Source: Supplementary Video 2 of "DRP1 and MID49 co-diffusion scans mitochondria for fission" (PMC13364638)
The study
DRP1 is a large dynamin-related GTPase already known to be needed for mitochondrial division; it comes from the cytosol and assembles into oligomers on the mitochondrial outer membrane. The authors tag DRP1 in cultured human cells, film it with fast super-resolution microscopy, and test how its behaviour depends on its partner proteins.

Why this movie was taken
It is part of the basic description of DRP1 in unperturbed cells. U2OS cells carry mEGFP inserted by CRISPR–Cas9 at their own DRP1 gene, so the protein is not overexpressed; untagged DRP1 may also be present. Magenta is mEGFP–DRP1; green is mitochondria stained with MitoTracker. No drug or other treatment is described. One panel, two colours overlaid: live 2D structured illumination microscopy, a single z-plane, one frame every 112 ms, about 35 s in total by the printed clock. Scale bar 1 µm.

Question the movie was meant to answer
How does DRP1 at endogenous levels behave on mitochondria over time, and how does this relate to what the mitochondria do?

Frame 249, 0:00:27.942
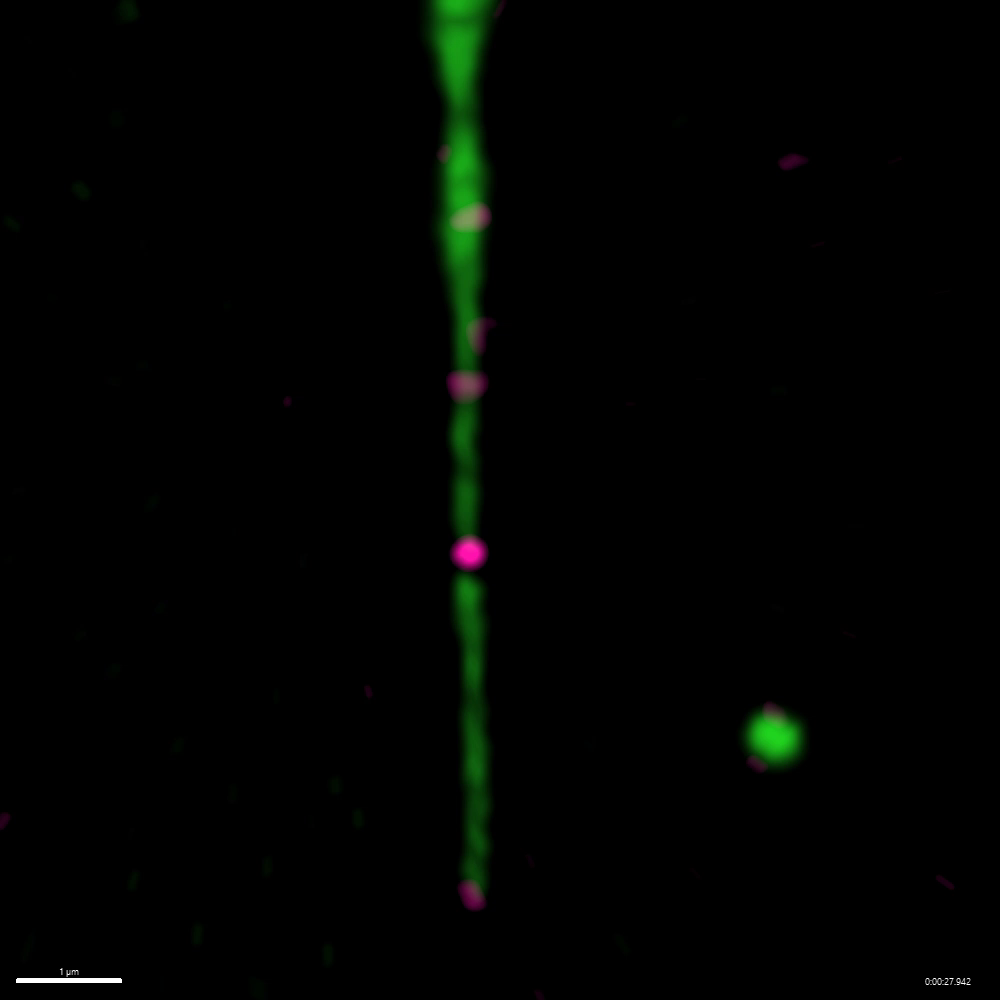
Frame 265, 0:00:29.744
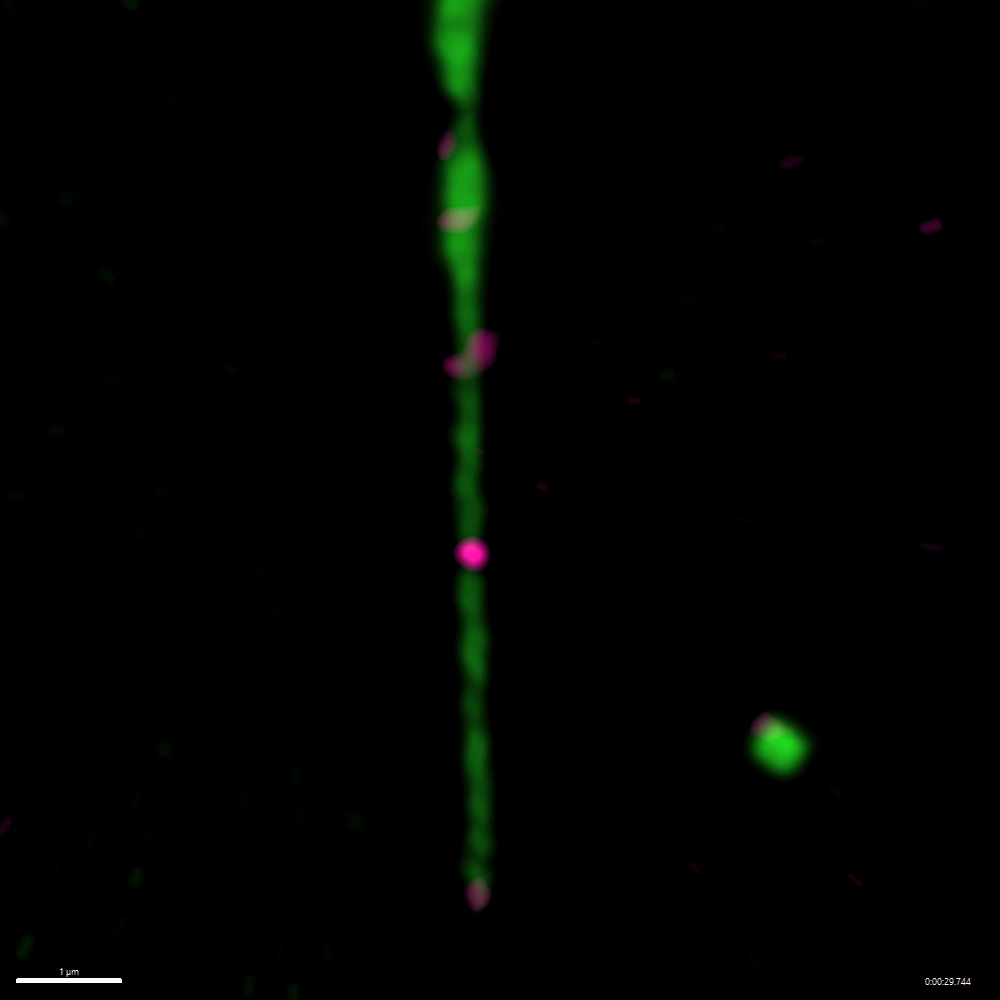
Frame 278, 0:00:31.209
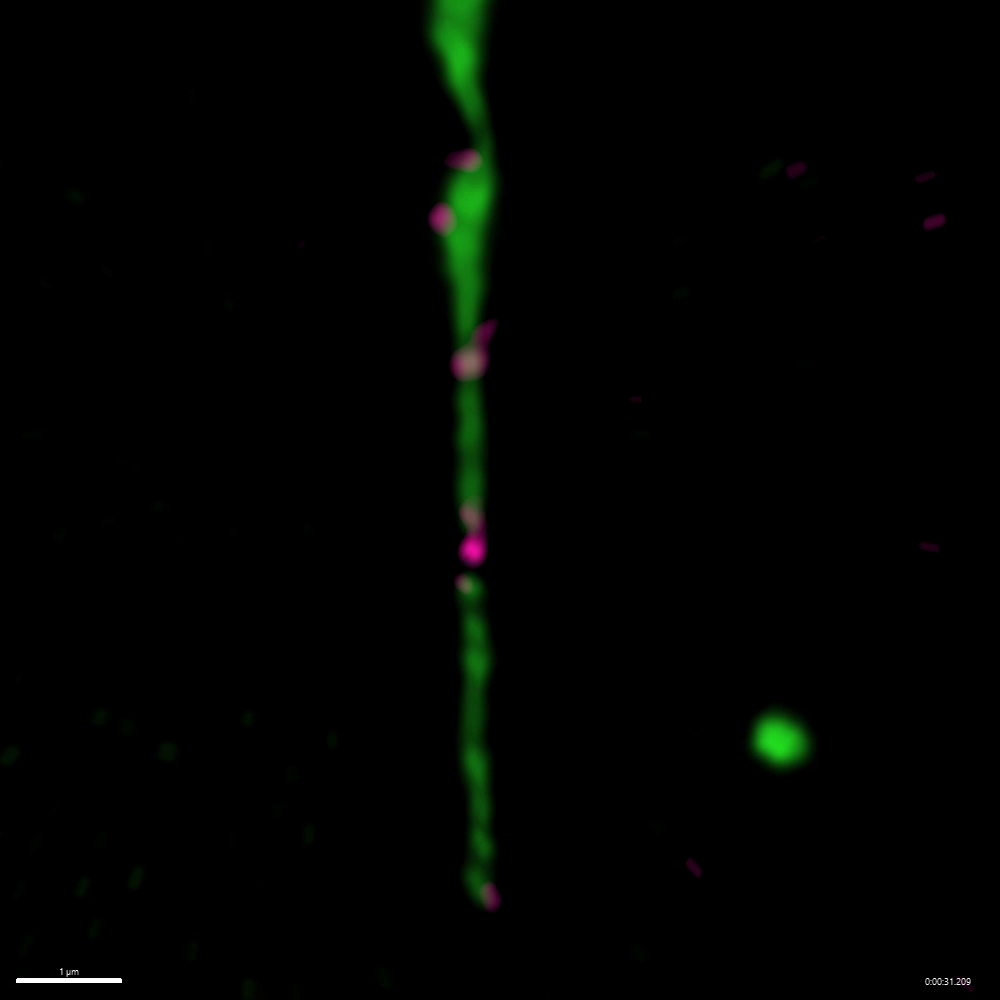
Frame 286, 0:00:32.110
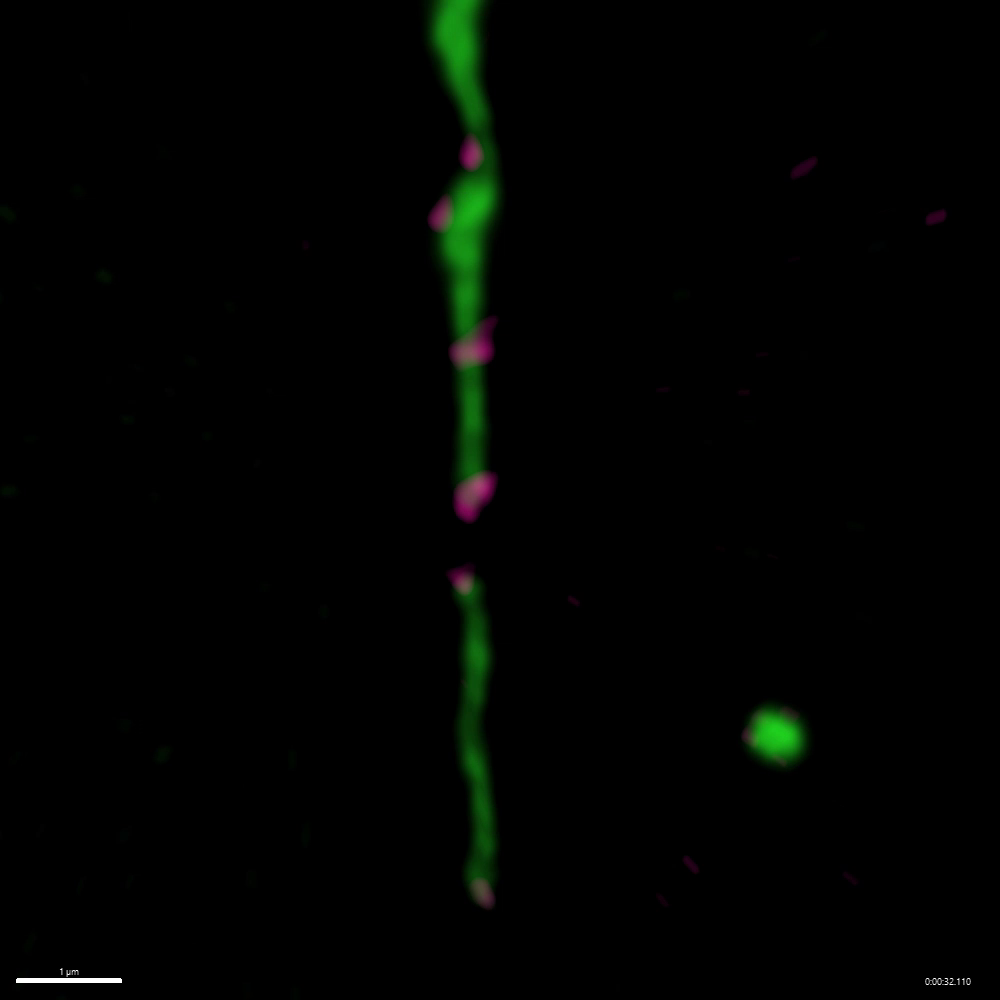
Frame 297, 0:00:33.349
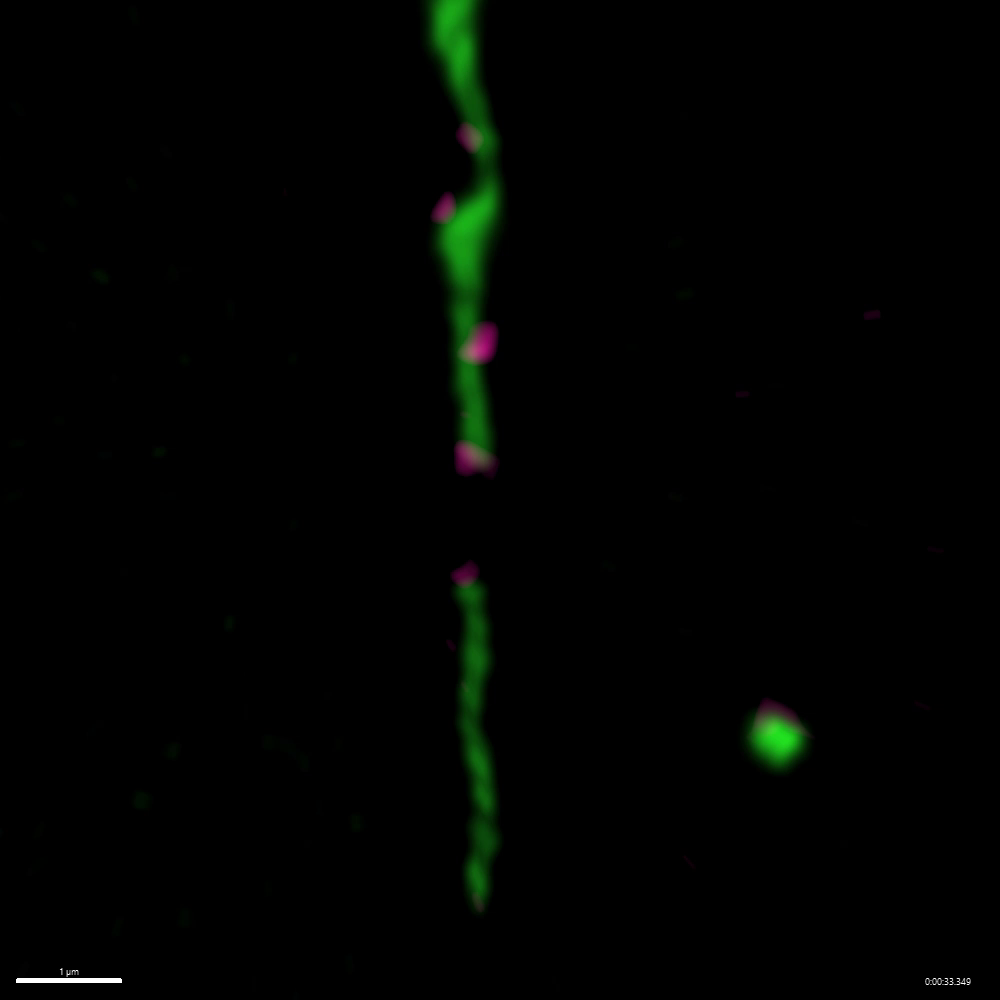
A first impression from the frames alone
A bright DRP1 core sits in a matrix-free gap with smaller DRP1 spots on both matrix ends, so the site briefly has three parts. Seen: at frames 277-278 the brightest DRP1 lies between the two matrix ends with almost no MitoTracker signal beneath it. One smaller DRP1 spot marks the shoulderward matrix end and a fainter one marks the distal end. By frame 286 the core is gone from the gap and most DRP1 caps the shoulderward end. Known: MitoTracker mainly reports the inner compartment, and DRP1 acts on the outer membrane. Inference: the core may hold a matrix-free outer-membrane thread up to about 0.4 µm long. The matrix would then have separated first, and the thread would have been cut near its distal side and drawn into the other end. An alternative is that two weak points flank one rigid DRP1 collar, with the matrix drawing back from both sides. A cut at both points could release a DRP1-coated membrane fragment, but no free fragment is visible here.

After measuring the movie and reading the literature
Three-part division site is mostly time blending
In the one division studied, the apparent three-part DRP1 site (a centre spot plus two end spots) appears only while each displayed image blends about 1.5 seconds of raw exposures from before and after the split, so the movie does not show that the three parts existed together.

First, the limits. This is one division. Whether the inner compartment parted before the outer membrane cannot be tested here, because no outer-membrane marker was imaged, and without raw exposures the blending cannot be undone.

When a mitochondrion divides, DRP1 gathers in one spot on a narrowed stretch and afterwards sits on both new ends. The first reader saw an in-between stage: a DRP1 core in a dye-free gap, with smaller spots on both ends. It is visible: an automatic peak test finds all three spots in frames 277-284, 8 of 88 frames scored.

But those frames are not instants. Background noise stays correlated between frames and loses all correlation by 13 frames, and changes are reversed 13 frames later in both colours, which shuffled frames do not show. Each image thus blends 13 exposures, about 1.5 s, although the clock advances 112 ms. The caption says burst mode, and a published test found that such rolling reconstruction does not improve time resolution.

The division carries the same fingerprint: each end-spot step is mirrored 13 frames later. The core is at most 3% from frame 285 on, so exposures from 273 hold no detectable core, while the end spots enter clearly at 276 and 277. Mixing the real images from before and after the split reproduces three spots in 9 of 12 mixes, though neither image has three.

Several measurements do not fit a plain two-image mix: the core fades unevenly (0.32 at frame 284, then gone), the upper spot passes through intermediate positions, and the fit is only moderate in the middle. Recoil after the split and uneven reconstruction could explain this; a brief stretched bridge may also be real. Video 3, the one other fission examined, stretches and pinches in two with no third part. The 13-frame echo appears in DRP1 in both other movies opened, weakly in Video 1, and is absent from Video 1 MitoTracker.

One element survives: from frame 240 to 272 the matrix dye is undetectable over 0.19-0.27 um at the DRP1 spot. A very thin matrix neck would look the same, so matrix separation is not shown. Matrix-free tubules and early inner constriction are already published.

The source paper shows a spot, a dumbbell or strand across the gap, and two caps, with no three-part claim in the passages read. Two cautions, as inferences: times under about 1.5 s here, possibly including the decay in Fig. 1h, should be read with the window in mind; and this one event split about 80:20, not equally.

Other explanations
1) Matrix parted first, outer-membrane thread under the core. Needed test, an outer-membrane marker, cannot be run here. For: the dark gap in frames 240-272 is too long to be blend. Against: a sub-resolution matrix neck would also look black after SIM2 and black-level adjustment (inference); wide recoil starts only with the DRP1 split. The 'up to 0.4 um' came from blended frames. About 0.05 as cause of the three-part look; about 0.15 as a hidden pre-split state.
2) Two weak points beside a rigid collar, two cuts. Against: no raw exposure found holding both core and distal cap; no free fragment after frame 285. About 0.03.
3) Real stretched DRP1 bridge. For: strand in frames 279-284, intermediate upper-spot positions, dumbbells in Fig. 1f, ED Fig. 2g, ED Fig. 3b and Video 3. Against: the same blending can draw or prolong it. About 0.3 that some brief stretching is real.
4) Duplicated frames, bleaching, focus: no repeats in 241-313; site sum about 170-230 from 265 to 288.

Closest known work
Nearest: PMC7901338 (opened, passages): rolling SIM, naming the Elyra 7 BURST mode, gives no better temporal resolution. Same mechanism; what is left is only its demonstration in this movie.
PMC10998583 (opened, passages): tail-autotomy fission of thin tubules; outer and inner membranes can decouple, matrix-free segments (18.95% of spontaneous tubulations, COS-7), with an OMM marker. Nearest to the proposed thread; differs in not following this DRP1 split.
PMC5472732 (opened, passages): inner-compartment constriction primes division in neurons; resembles the pre-split gap.
PMC6286342 (not opened; search abstract): Drp1 constricts and severs tubes.
PMC13364638 (source, opened): DRP1 goes to both tips.

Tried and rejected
Repeated frames: none in 241-313. Speck lifetimes as window test: mostly 1-5 frames with a tail, not peaked at 13, so no support from that test; threshold-dependent. Two-image fit: R2 above 0.9 at both ends, 0.66-0.83 in frames 276-283. Exposure-by-exposure order by differencing: not trusted (core step -41 at frame 285). Video 3 zone echoes noisy. Video 1: DRP1 echo weak, MitoTracker echo absent; lag 1 dominates. 80:20 split: one event, clipped display values.

